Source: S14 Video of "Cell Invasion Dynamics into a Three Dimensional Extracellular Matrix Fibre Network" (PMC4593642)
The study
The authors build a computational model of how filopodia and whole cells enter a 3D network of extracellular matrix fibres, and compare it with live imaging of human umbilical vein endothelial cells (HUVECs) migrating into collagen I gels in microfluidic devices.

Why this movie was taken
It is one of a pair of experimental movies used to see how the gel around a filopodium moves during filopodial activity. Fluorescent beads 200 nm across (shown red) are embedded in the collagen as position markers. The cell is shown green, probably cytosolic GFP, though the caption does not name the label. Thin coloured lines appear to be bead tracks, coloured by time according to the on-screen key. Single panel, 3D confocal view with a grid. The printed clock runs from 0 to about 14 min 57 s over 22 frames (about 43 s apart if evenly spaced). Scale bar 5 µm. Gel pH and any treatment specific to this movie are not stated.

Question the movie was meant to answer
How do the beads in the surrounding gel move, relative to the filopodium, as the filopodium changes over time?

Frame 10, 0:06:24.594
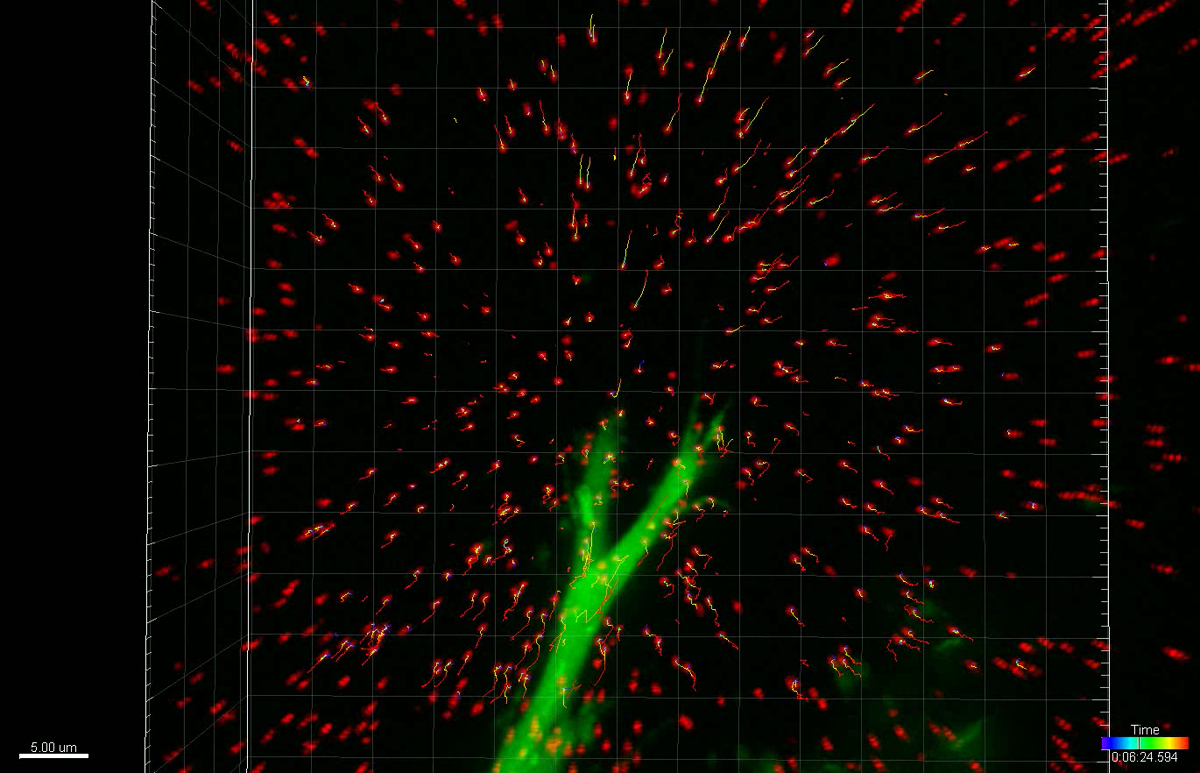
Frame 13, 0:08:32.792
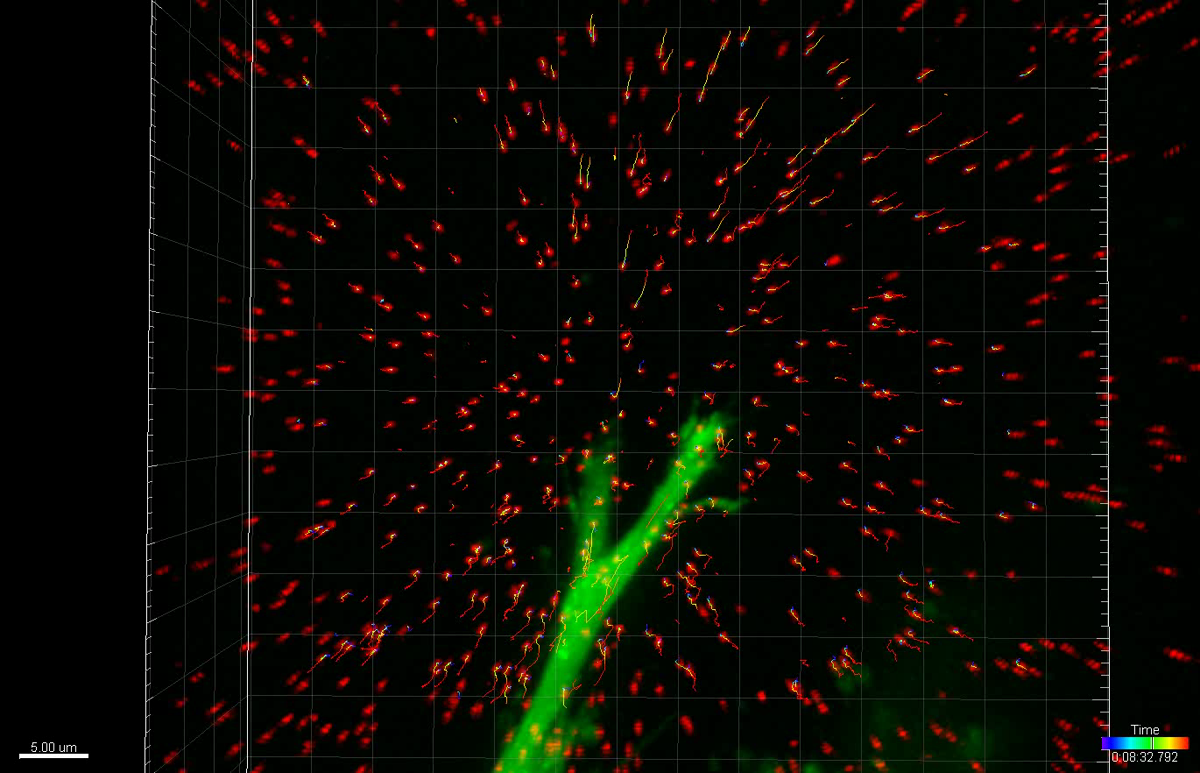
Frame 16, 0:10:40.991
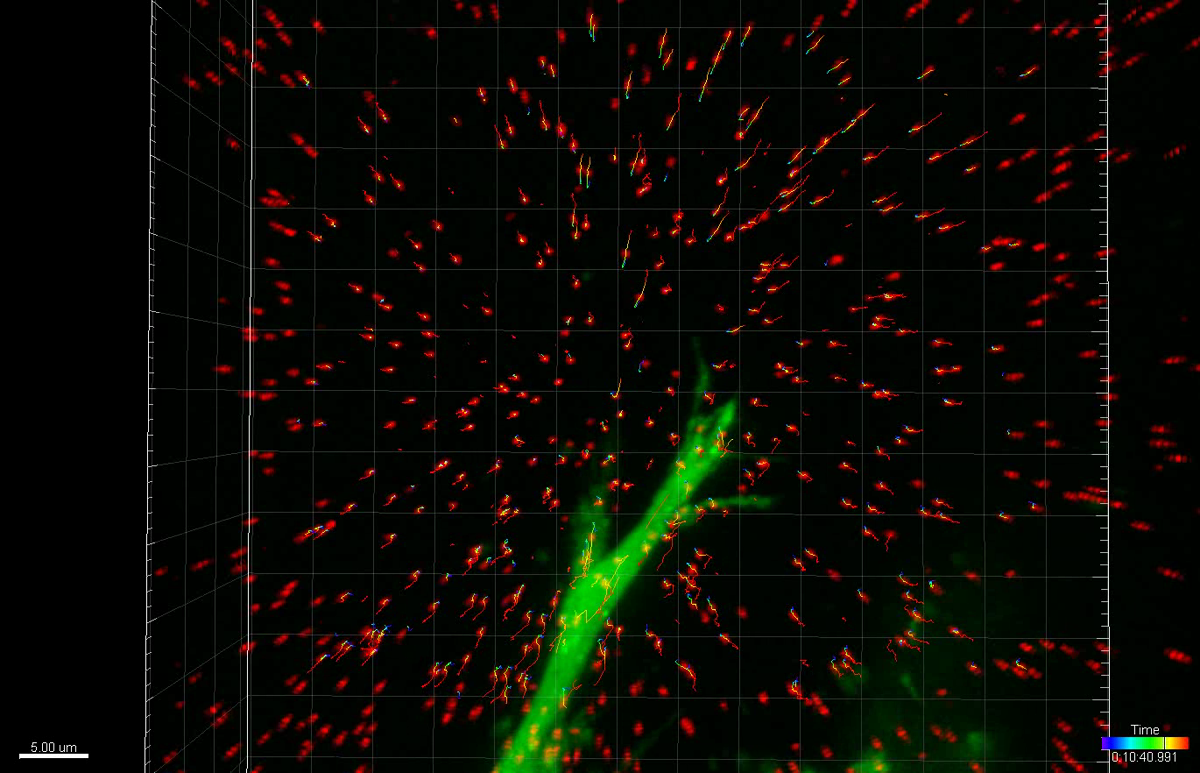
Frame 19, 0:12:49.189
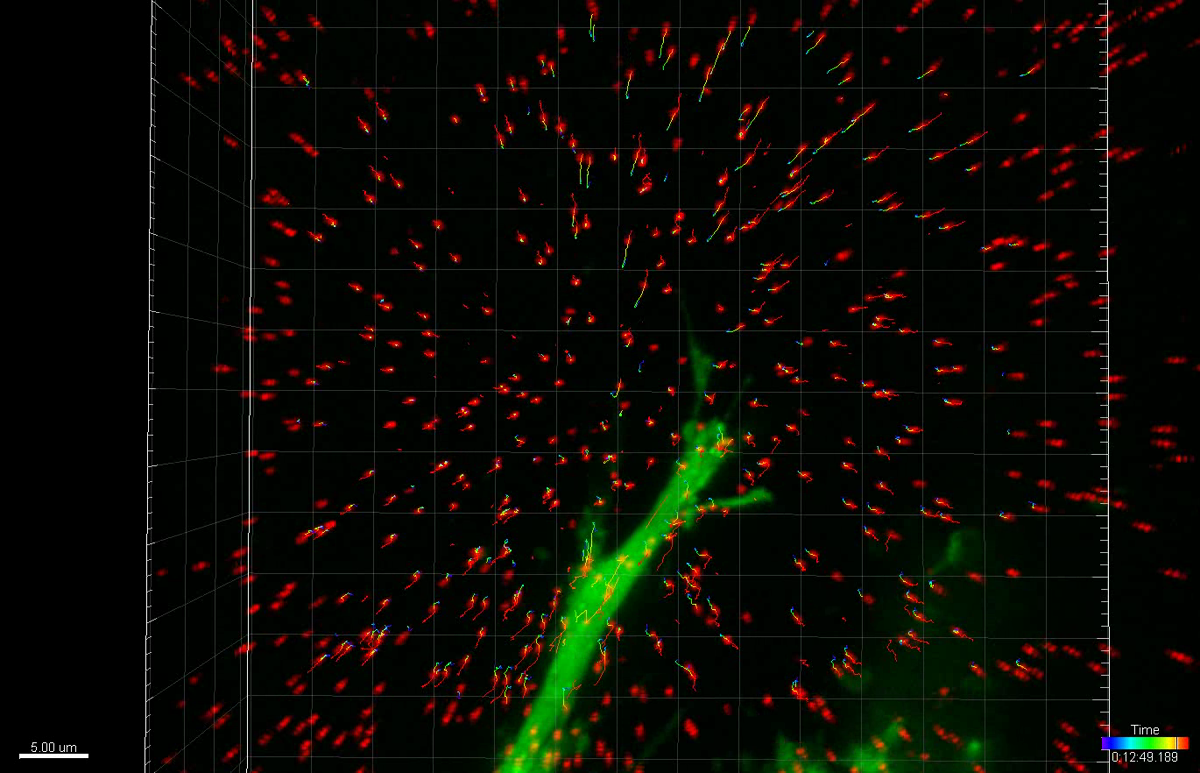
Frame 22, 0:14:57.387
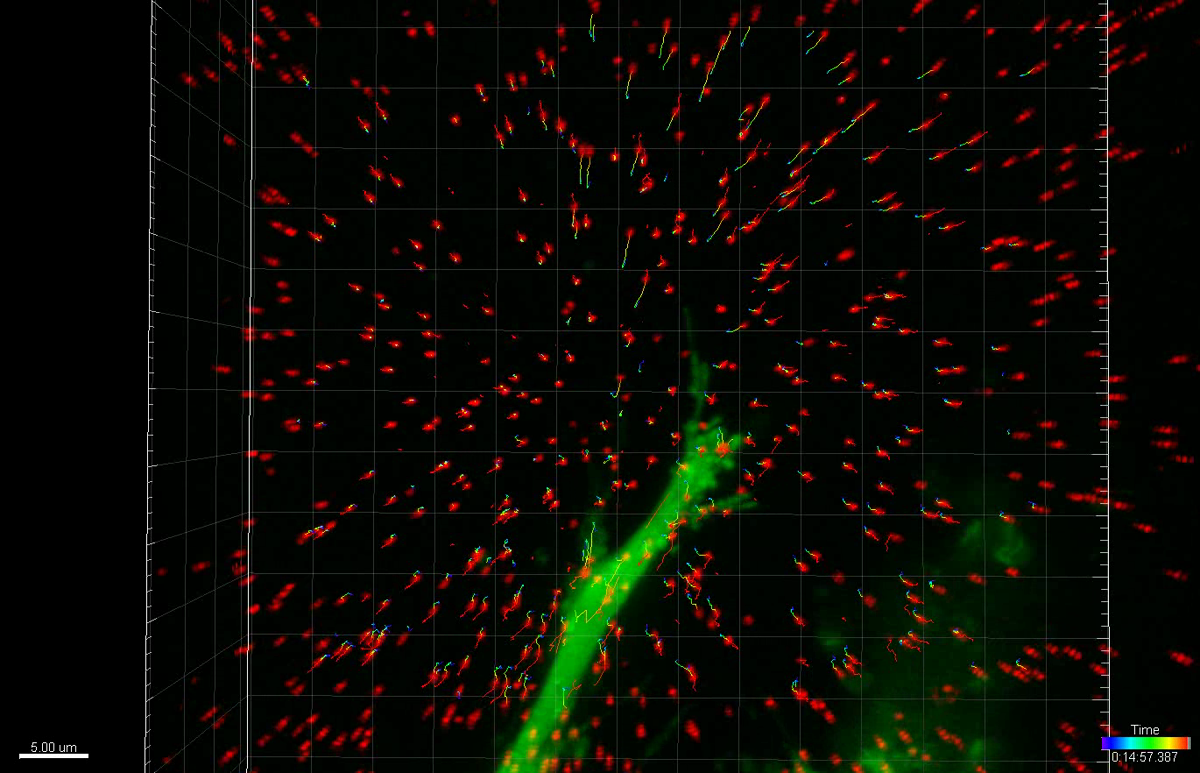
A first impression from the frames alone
The recoil first shows far from the cell, before the branch's fastest collapse. Forward motion begins at about 7:50 (frame 12) and is clearest 10 µm or more from the branch, whereas the fastest shortening comes between frames 13 and 16 and the fastest recoil between frames 16 and 19. If the branch simply let go, near beads should move at least as early as far ones. A far-first start could mean a distant cell or gel boundary pulls harder, a distal fibre link slips, or near beads are still held by residual adhesions. This would reverse the causal order: loss of the anchor could trigger collapse of the branch. With 43 s intervals the order is only suggestive.

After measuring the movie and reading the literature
Gel by a retracting tip springs back last
In one movie, as a branch of a vessel-lining cell pulled back, most moving markers in the collagen 10-28 µm ahead sprang forward about two minutes before the four moving markers within 6 µm of its tip.

First, what is missing or went against the claim. This is one retraction in one movie; the two other movies opened contain no recoil. The cell does not clearly collapse after the gel recoils: the branch had shortened 3.4-4.6 µm by frame 11, and its speeding-up falls between frames 11.8 and 14.8 depending on threshold. No label shows adhesions or fibres.

What is seen is a late start close to the tip. Six tracked beads lay within 6 µm and 60° of the frame-11 tip. Four of them recoiled, starting at frames 14.7-16.6; two did not recoil. Of 22 recoiling beads 10-28 µm ahead, 20 started before frame 14.7, with a median of 13.0. The lag is about 3 frames, or 2 minutes, and survives two ways of removing the spread of the whole view. Among 37 four-bead clusters ahead of the cell, only the four at the tip were this late. Chance placement is therefore less likely, but four beads remain four beads.

The claim is narrow. A mover 6.9 µm away, off axis, started early at 13.4. Measured from the frame-1 tip, the lag vanishes, because the branch has since withdrawn. A steady gradient farther out depends on the onset measure. The video also refreshes near frame 13, so far onset is uncertain by about a frame.

The cause is untested. My first reading was that the tip still dragged its gel backward. The two closest beads did creep back 0.12-0.16 µm, but non-moving beads crept as much, so that evidence falls. What remains is that the wider gel, front and rear, relaxed together at about frames 12.6-12.8, after being drawn inward up to about frame 8, and that some gel at the tip followed later. Residual holding at the tip would explain this. So would two sources: the right branch's thin filopodium shortened at frames 12-14. The point from which recoil spreads lies ahead of the left tip but is loosely fixed.

The source paper says only that beads move away during retraction. Fig 6 is simulation, Fig 5 follows one fibre in another experiment, and neither supplementary text mentions beads. The nearest paper opened, PMC4763258, already describes release and mixed bead directions at retracting endothelial protrusions. New here is only the timing, in one event. Faster 3D imaging with adhesion labelling, over several retractions, would test it.

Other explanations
(a) Whole-field relaxation or focus/perspective drift that scales with distance: 2.2-2.5% expansion is real, but removing it leaves the lag. 15% as main cause.
(b) Two sources: the right branch's thin filopodium shortens at frames 12-14, the time of far onset; the left tip frees its own beads later. For: timing. Against: strong recoil vectors at frames 11-16 converge at (604,302) raw, n=16, bootstrap y 272-356, or (610,321) corrected, n=9, y 290-379: ahead of the frame-11 left tip, but the range includes the frame-1 tip at y 355, and only upper beads were used. 20%.
(c) Pull from a distant cell or gel edge: for, forward displacement near 2 µm from 4 to 22 µm ahead in the strong movers; against, rear beads move rearward at the same time. 5%.
(d) Chance, depth mixing or tracking, with four beads: neighbours differ greatly in motion. 15%.
(e) Anchor loss triggers branch collapse: not supported; shortening began some 6 min before the far onset.

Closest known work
Nearest: PMC4763258 (opened in passages). Endothelial sprouts in collagen with beads: 'release' on lamellipodial retraction, possibly by bond breakage, and opposing bead movements in the same region. Same: outward recoil during retraction, mixed directions near one protrusion. Left as new: the late start within about 6 µm of the tip (4 responders, one event); not found in the passages read.
PMC6946139 (opened in passages): HUVEC sprouts; beads move towards a retracting protrusion, read as contraction. Differs: no onset against distance in the passages read.
PMC6414652 (opened in passages): recoil after adhesion failure at the trailing edge in synthetic fibres.
PMC9280074 (abstract only): model of force propagation in fibre networks.

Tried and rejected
Frame-1 tip reference: no order; the frame-11 tip was adopted after a check, so it is post hoc, though it is where the branch was at onset. Overlay colour as a clock: non-monotonic, failed. Dilation removal: did not abolish the lag. Codec freezing: limits timing to about one frame. Backward creep as a sign of dragging: rejected. Tracking hop at (565,341): not supported.

